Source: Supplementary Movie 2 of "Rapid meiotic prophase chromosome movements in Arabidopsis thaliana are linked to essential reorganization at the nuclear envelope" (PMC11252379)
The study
The authors film whole living anthers, dissected from flower buds, by 3D confocal time-lapse microscopy, and track centromeres during male meiotic prophase in wild type and mutants.

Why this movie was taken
It introduces the imaging and tracking method. It is a close-up of the wild-type anther acquisition in Supplementary Movie 1, with a meiocyte at bottom left and somatic cells at upper right. GFP-CENH3 (green) marks centromeres in all cells; REC8-RFP (magenta) marks meiocytes only, and its signal bleaches quickly. Some frames show the fluorescence, others the computed tracking: spheres are detected centromere spots and lines are their tracks; the meaning of the individual track colours is not stated. Centromeres whose signals merge cannot be told apart. The acquisition lasted 723 s; a clock (h:min:s) is printed at bottom right and may restart if the sequence is replayed. The frame interval and exact prophase stage are not given for this movie. Scale bar 2 µm.

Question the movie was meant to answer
How do centromeres in a meiocyte behave over time, compared with those in neighbouring somatic cells?

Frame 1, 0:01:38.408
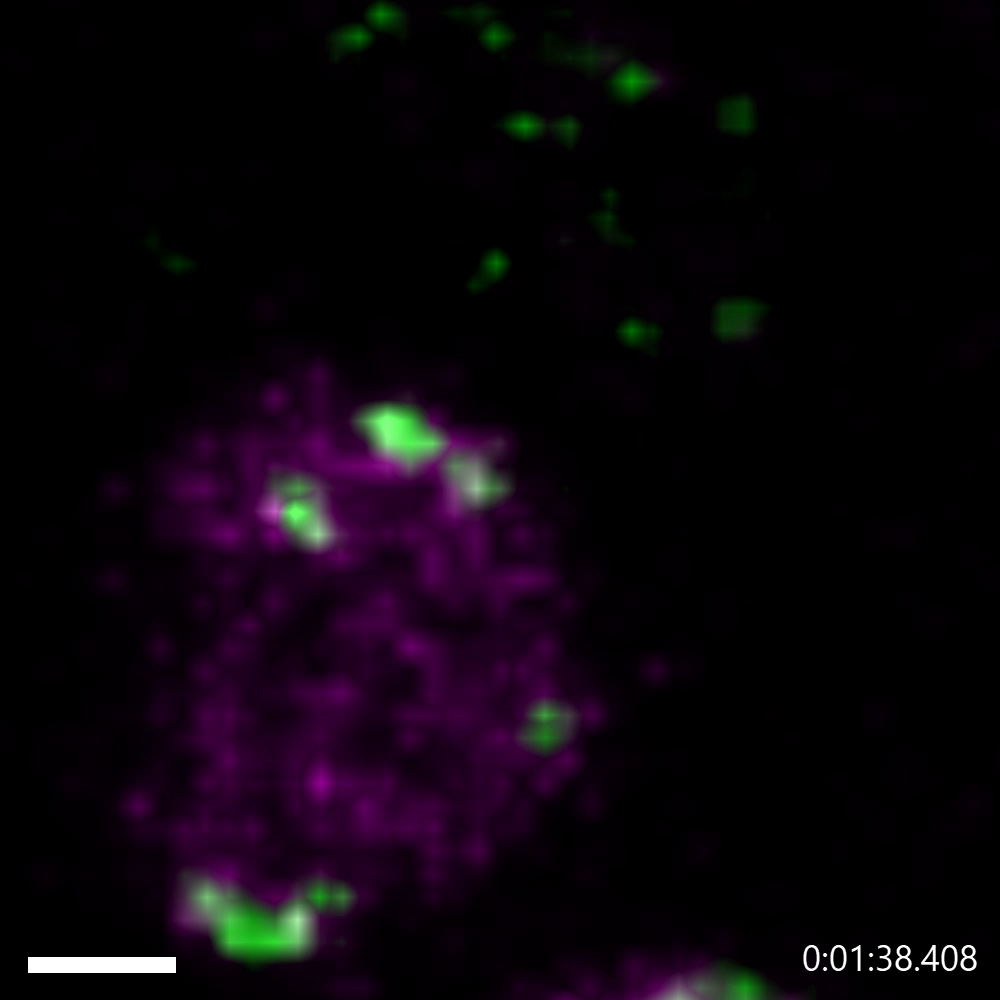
This anther holds two kinds of cell with different chromosome programmes. The meiocyte is in prophase of meiosis I, when homologous chromosomes find each other, pair and recombine, while the neighbouring somatic cells serve as a built-in comparison. GFP-CENH3, the centromeric histone, marks centromeres in both. REC8-RFP, the meiotic cohesin that holds sister chromatids together along the chromosome axes, identifies the meiocyte. In many organisms, cytoskeletal motors pull on prophase chromosomes through SUN–KASH bridges across the nuclear envelope, usually at telomeres, and centromeres are carried along. The experiment asks whether meiocyte centromeres move differently from somatic ones in the same tissue.

At this moment the meiocyte's REC8 fills a nuclear territory roughly 6 by 8 µm. It is patchy rather than resolved into threads, so it does not fix the stage. The centromeres sit mostly around the rim of this territory, probably near the nuclear envelope. They form about five to eight resolvable signals, several large or lobed. A diploid Arabidopsis cell has ten chromosomes, so some centromeres are probably paired or clustered, though others may be out of view. The somatic centromeres are smaller, dimmer and scattered, without appreciable REC8. A second REC8-positive cell, probably another meiocyte, enters at the lower edge. One frame cannot reveal motion.

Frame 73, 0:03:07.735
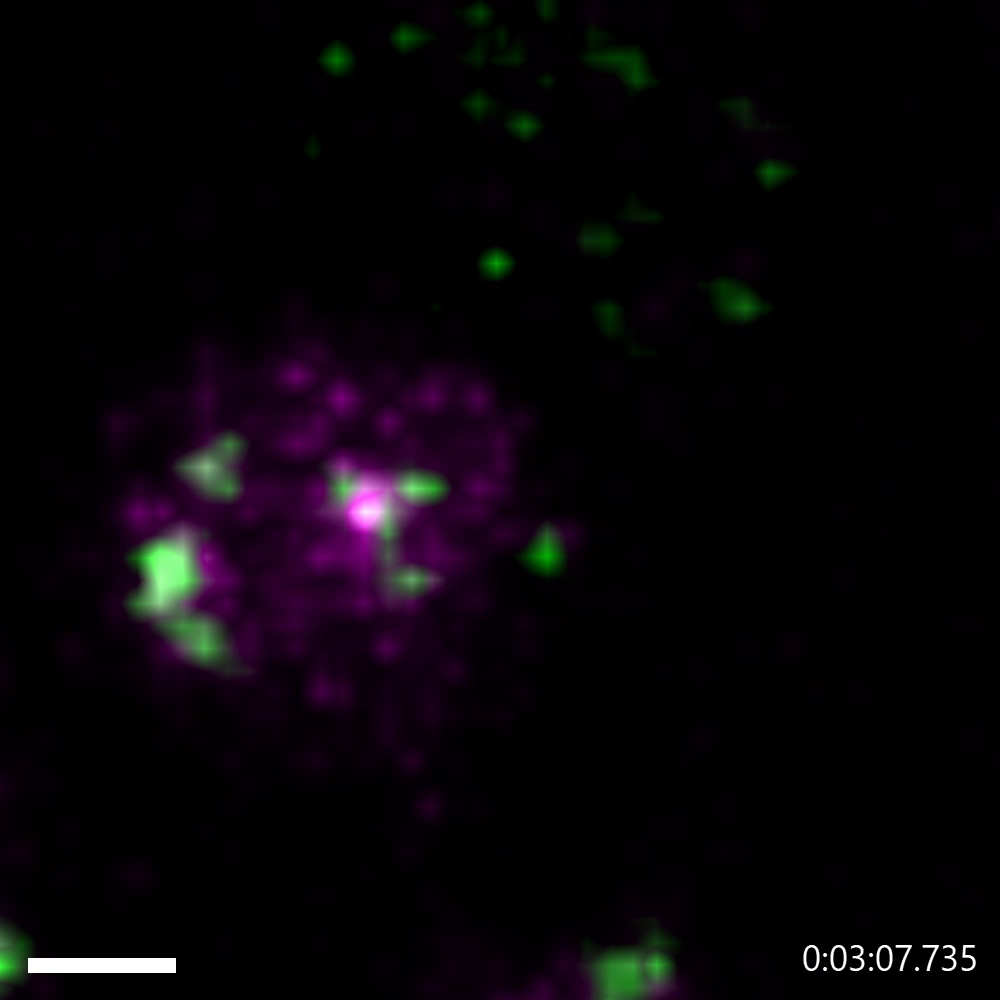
The meiocyte is actively moving its chromosomes while its somatic neighbours' centromeres mostly jitter in place. Somatic CENH3 spots flicker but keep much the same layout, including the one nearest the meiocyte, so tissue drift cannot explain the difference.

In the meiocyte, the centromere signals farthest from the basal cluster separate, gather into two groups by about 2:23, then disperse. The large cluster at the opposite end shifts about 2 µm inward over 75 s and is gone from there 15 s later, when a similar cluster appears at the nuclear flank. If it is the same one, it travelled over 3 µm, at 0.2 µm/s or more.

The REC8-marked chromosome mass also changes from elongated to compact, and its centre shifts about 2 µm away from the basal end. Bleaching dims REC8, but the centromeres have left the vacated end too, so the chromosome mass probably moved or tilted as a body, with individual movement on top because centromere spacing changes. REC8 marks chromosomes, not the envelope, so this need not mean that the nucleus turned: in another wild-type meiocyte of the same study, whose envelope was labelled, an envelope landmark kept its angle within about 10° while centromeres travelled past it. Cytoskeletal forces transmitted through the envelope are a likely, untested cause.

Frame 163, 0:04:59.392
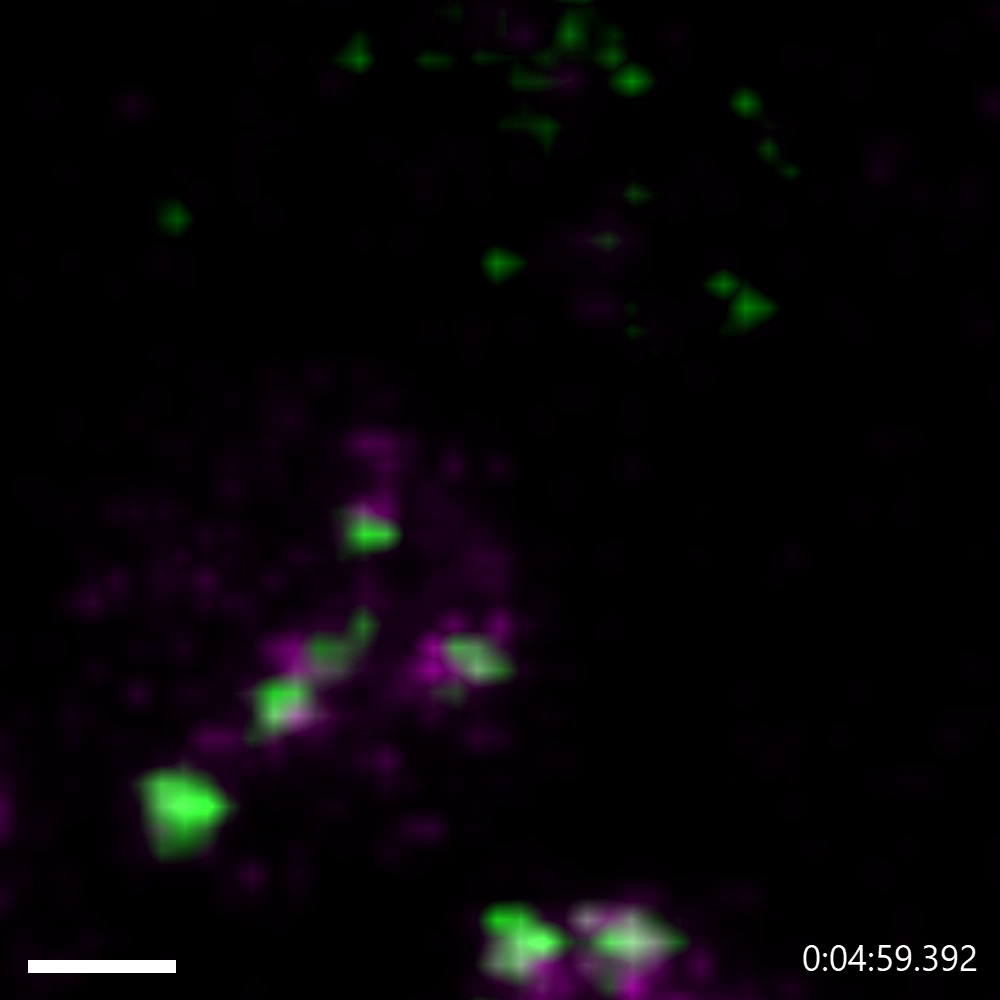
The meiocyte turns its chromosomes together, clockwise as viewed, then nearly stops, so the movement is sustained but comes in bouts. Its centromeres string out away from the somatic cells by 3:27 and regroup by 3:44. The large central cluster then swings to the basal end, about 2.6 µm by 4:02 (roughly 0.15 µm/s), while the group on the outer flank rises and crosses the opposite end. The elongated REC8 mass turns with them, by roughly 85° between 3:52 and 4:22. Chromosome axes and centromeres turning together argue for rotation of the chromosome set inside the nucleus rather than independent shuffling. The turn then slows, and by 4:59 the centromeres have withdrawn from the outer end toward the base.

Clusters form and break within about 20 s, so merged CENH3 signals need not be stably paired centromeres; some may only overlap in projection. Changing spacing shows that individual chromosomes probably also move. Bleaching makes the REC8 outline less reliable.

The neighbouring meiocyte brings two clusters into view, so it is probably mobile too. The somatic centromere nearest the meiocyte shifts only about 0.1 µm, which points to meiocyte-specific, probably cytoskeletal, forces.

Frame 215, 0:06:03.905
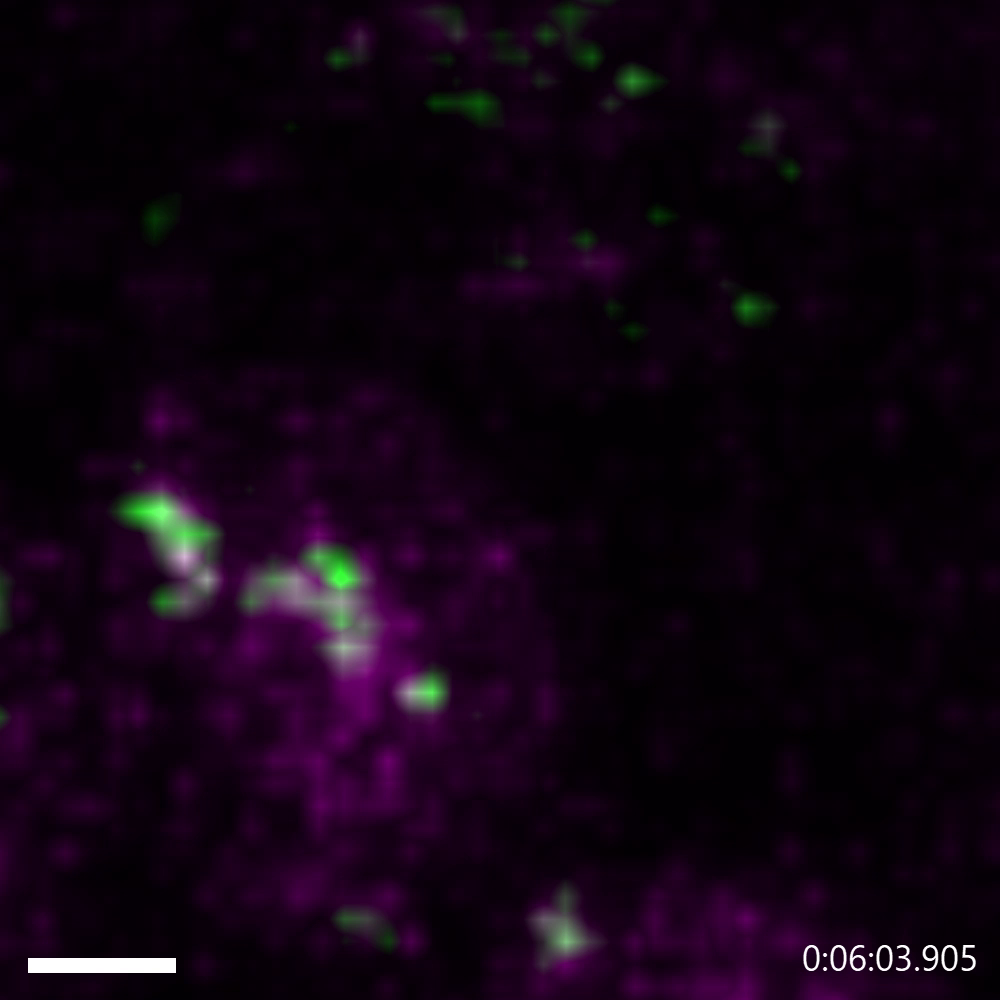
The meiocyte resumes turning its chromosome set clockwise, after the lull that began near 4:25. For about 20 s its large outer cluster barely shifts, though it loosens and a pair of centromeres on the opposite flank separates. From about 5:22 to 5:51 the signals circulate clockwise as viewed: the outer cluster rises along one side of the nucleus, while a centromere on the other side travels about 4 µm the opposite way, near 0.13 µm/s. The REC8 mass turns too, by roughly 100° between about 5:31 and 6:11. Opposed motion on two flanks, shared by the chromosome axes, argues for rotation of the chromosomes within the nucleus rather than cell drift. Spacing still changes, so individual chromosomes probably also move, or the set tilts in depth. By 6:04 several centromeres have regrouped into a chain, too fast to follow identities.

Forces on chromosome ends at the nuclear envelope could drive such turning, but none are visible here. The brightest somatic centromere near the meiocyte stays within about 0.1 µm. REC8's apparent rise comes with brighter background everywhere, so it probably reflects display scaling, not new cohesin.

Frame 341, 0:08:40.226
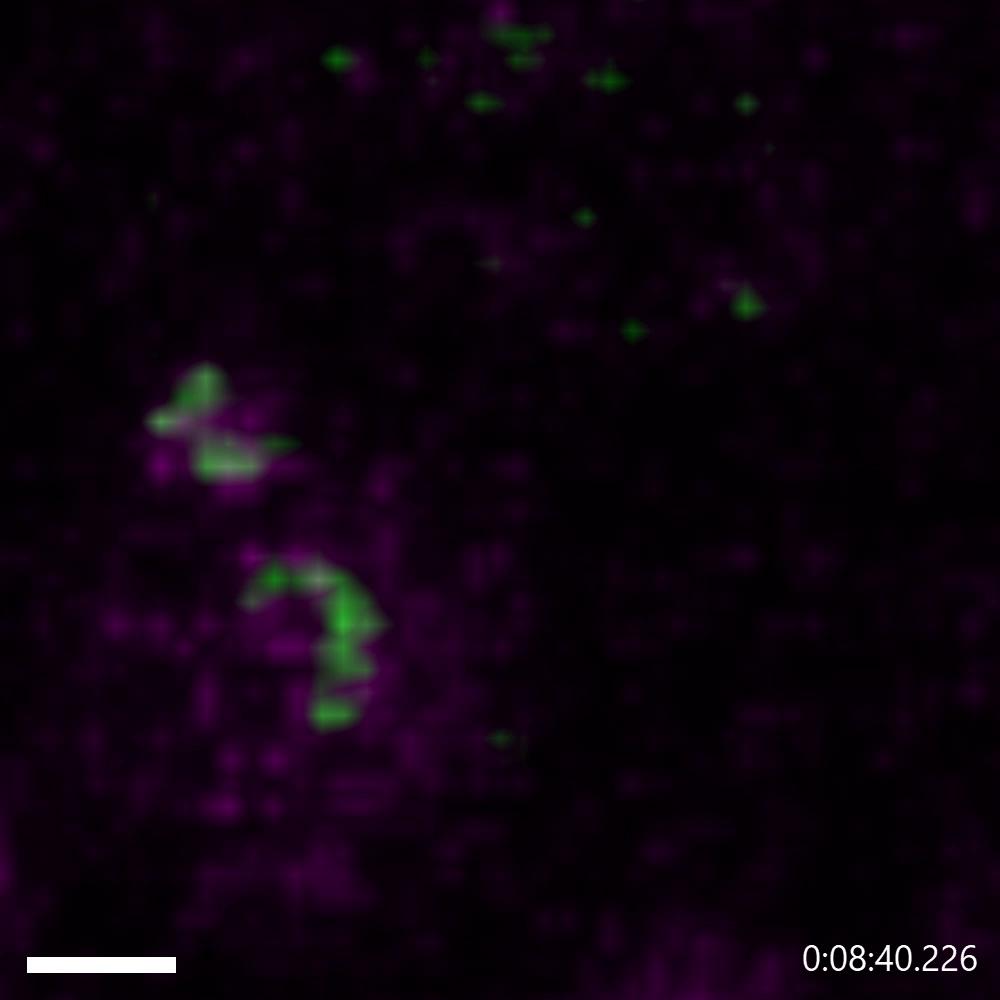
The meiocyte keeps its chromosomes moving for another two and a half minutes, alternately spreading and gathering its centromeres. A large CENH3 cluster lies on the flank nearer the somatic cells by 6:31, then another, perhaps the same one, lies farther round that side at 6:56. If it is the same, it moved at about 0.1 µm/s, continuing the clockwise turn. Meanwhile four centromeres stand apart on the opposite side, but that group is gone by 7:20, when a cluster appears at the basal end. Rigid rotation in the plane cannot explain both, so chromosomes probably also move individually or the chromosome set tilts within the nucleus.

Most visible centromeres are basal by 7:48, spread again at 8:15, and form an outer cluster and a curved chain by 8:40. This resembles the 6:04 layout, but identities are lost, so it does not prove a full revolution.

The neighbouring meiocyte's cluster disappears and reappears, while the reference somatic centromere dims and recovers within about 0.1 µm of its position. Motion therefore persists despite REC8-RFP fading, which fits bleaching better than cohesin loss.

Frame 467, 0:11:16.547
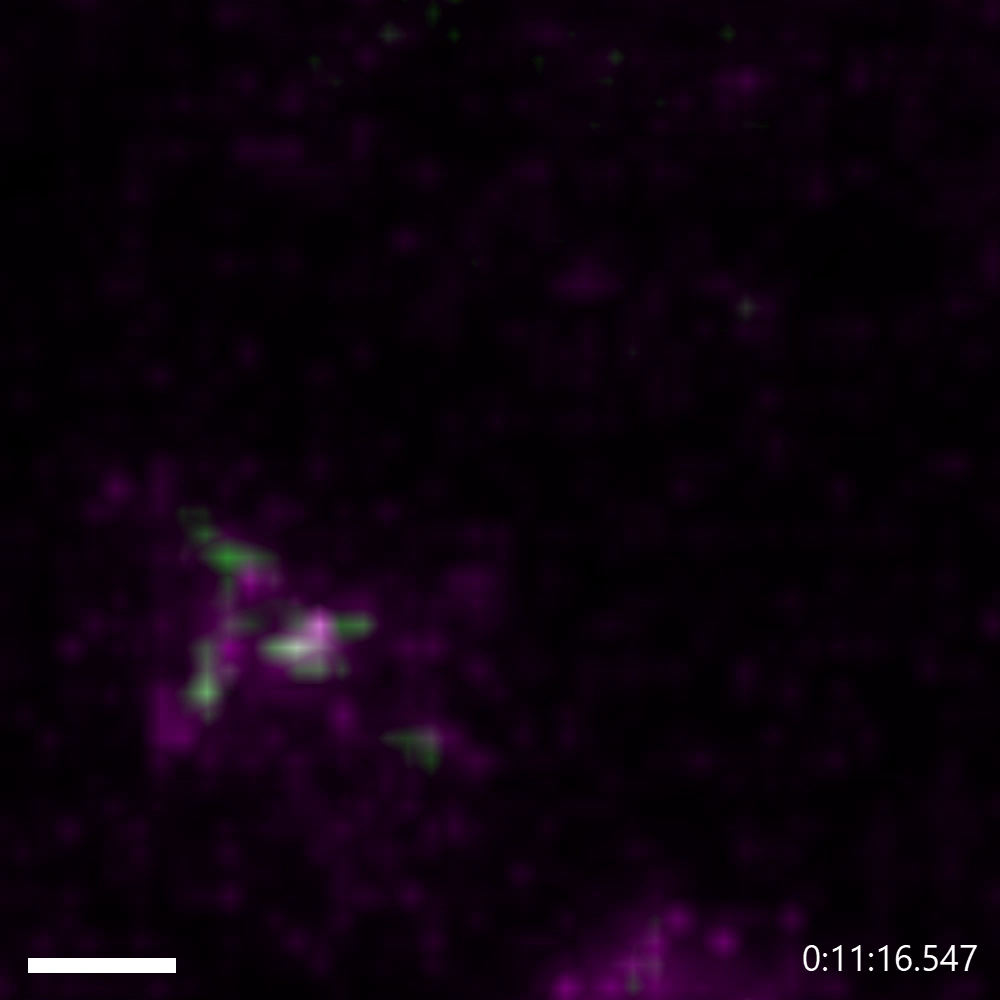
The meiocyte now combines fast reshuffling of centromeres with a collective withdrawal of the chromosome set from the outer end of its nucleus. The outermost CENH3 cluster merges into an arc by 9:05, and the centromeres then fan out into about six groups by 9:32. Most gather centrally by 9:59 and stack into a compact column by 10:24, while a few stay apart on the flanks and at the base. The outer limit of the visible centromeres recedes about 3 µm in 100 s, some 0.03 µm/s, well below the cluster estimates of 0.1–0.2 µm/s. It is not unique: the same limit withdrew by nearly 3 µm between 4:12 and 5:21, returned by 6:21, and receded again by 7:20. The chromosomes thus seem to shuttle within the nucleus rather than migrate steadily. By 11:16 they spread partly outward again, in a branched layout.

An off-centre chromosome mass turning or tilting would give such excursions, though centromeres leaving the imaged depth could mimic some of them. The reference somatic centromere wanders 0.3–0.4 µm but ends near its start, arguing against lasting tissue drift. Overall CENH3 dimming probably reflects bleaching or focus, not centromere loss.

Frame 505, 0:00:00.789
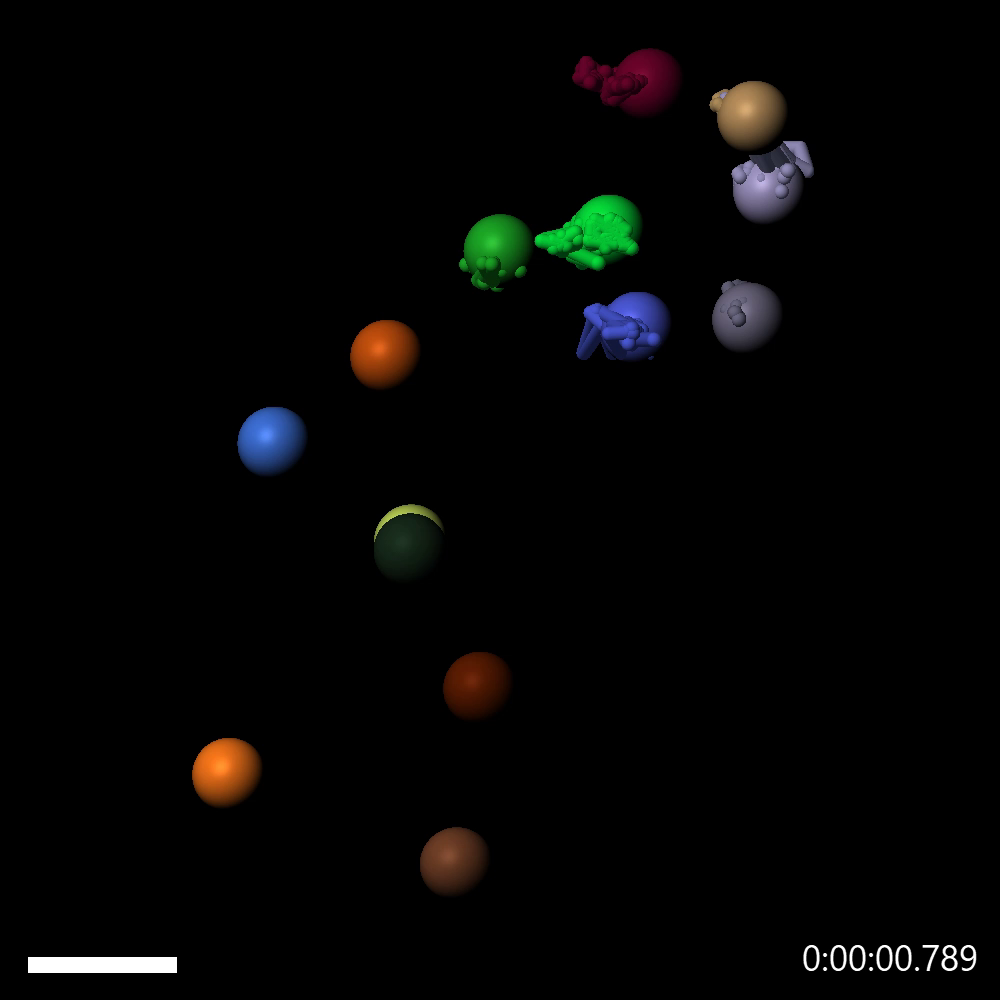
The meiocyte circulates its centromeres counterclockwise as the recording ends, opposite to the 5:22 turn. Its branched CENH3 layout opens into about six groups by 11:24. From about 11:34 the centromeres on the outer flank sweep toward the base, and from 11:46 one runs along the base toward the near flank, about 3 µm at 0.2 µm/s. An inner basal cluster stays almost in place meanwhile, so the chromosomes do not turn as one rigid body.

The clock then restarts with computed centromeres. The meiocyte has seven detections spread over about 7 µm; fewer than ten fits paired or merged centromeres, and two overlap in this view but are resolved as separate. Somatic detections already carry tangled tracks, probably drawn for the whole recording, so the meiocyte's lack of lines does not mean stillness. Some somatic tracks are compact, but others extend 1 µm or more, so somatic centromeres are confined but more mobile than my single reference centromere suggested, unless merging or detection errors widened those tracks.

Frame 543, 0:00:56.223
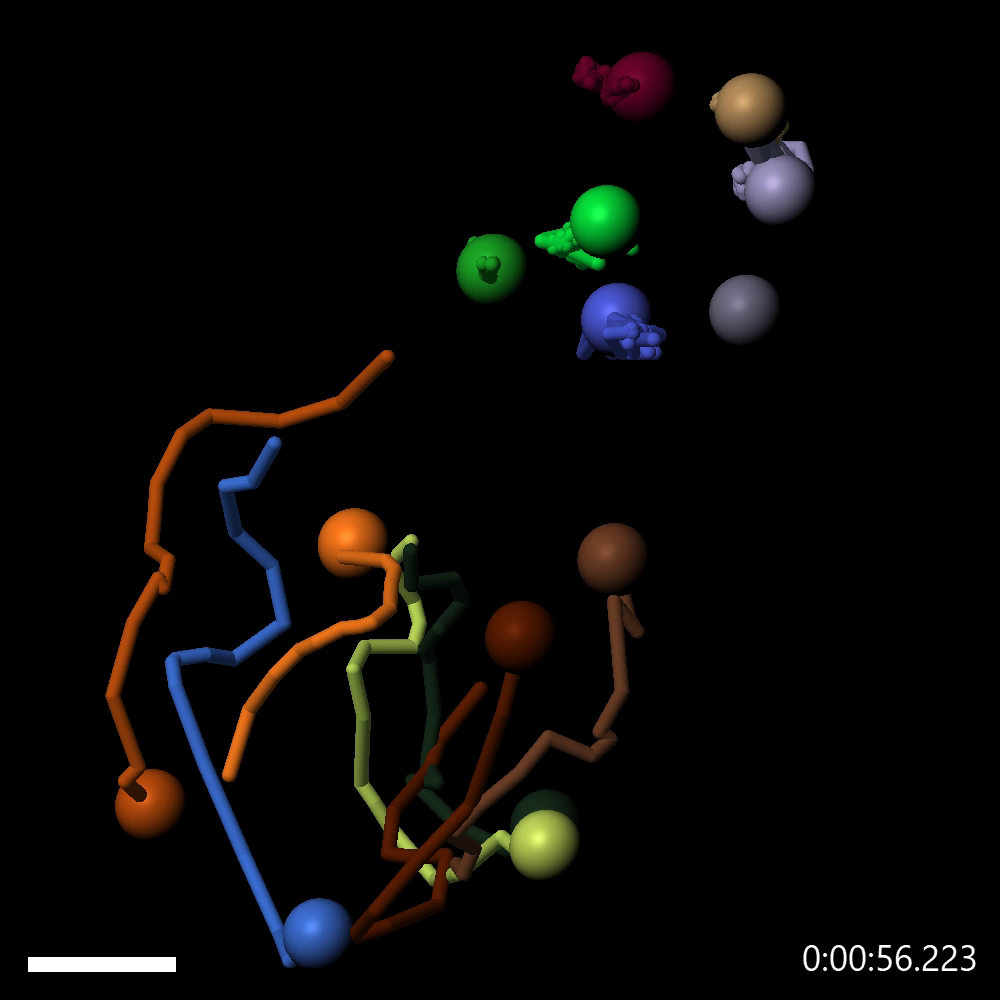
The meiocyte drives its centromeres several micrometres across the nucleus within 55 s, and the lines that now grow behind them confirm that their earlier absence did not mean stillness. The centromere nearest the somatic cells follows the outer flank for about 9 µm, averaging 0.16 µm/s, in line with my cluster estimates. A basal centromere climbs the opposite flank by about 4.5 µm, suggesting a turn in the opposite sense to the one at 5:22.

Bodily turning of the chromosomes is only part of it. One centromere heads outward between others moving basally, though it could lie at a different depth, and another goes basal, then reverses after 0:36. Most slow together at about 0:30–0:36, hinting at intermittent force. Two centromeres travel together, within about 1 µm, so they may be linked; homology is unproven. After the pause one centromere runs nearly straight to the base, about 3.6 µm in 9 s (0.4 µm/s); it is detected on the way, so a rapid pull is more likely than a tracking gap.

Somatic centromeres end within about 0.3 µm of their starts, so tissue drift cannot account for this.

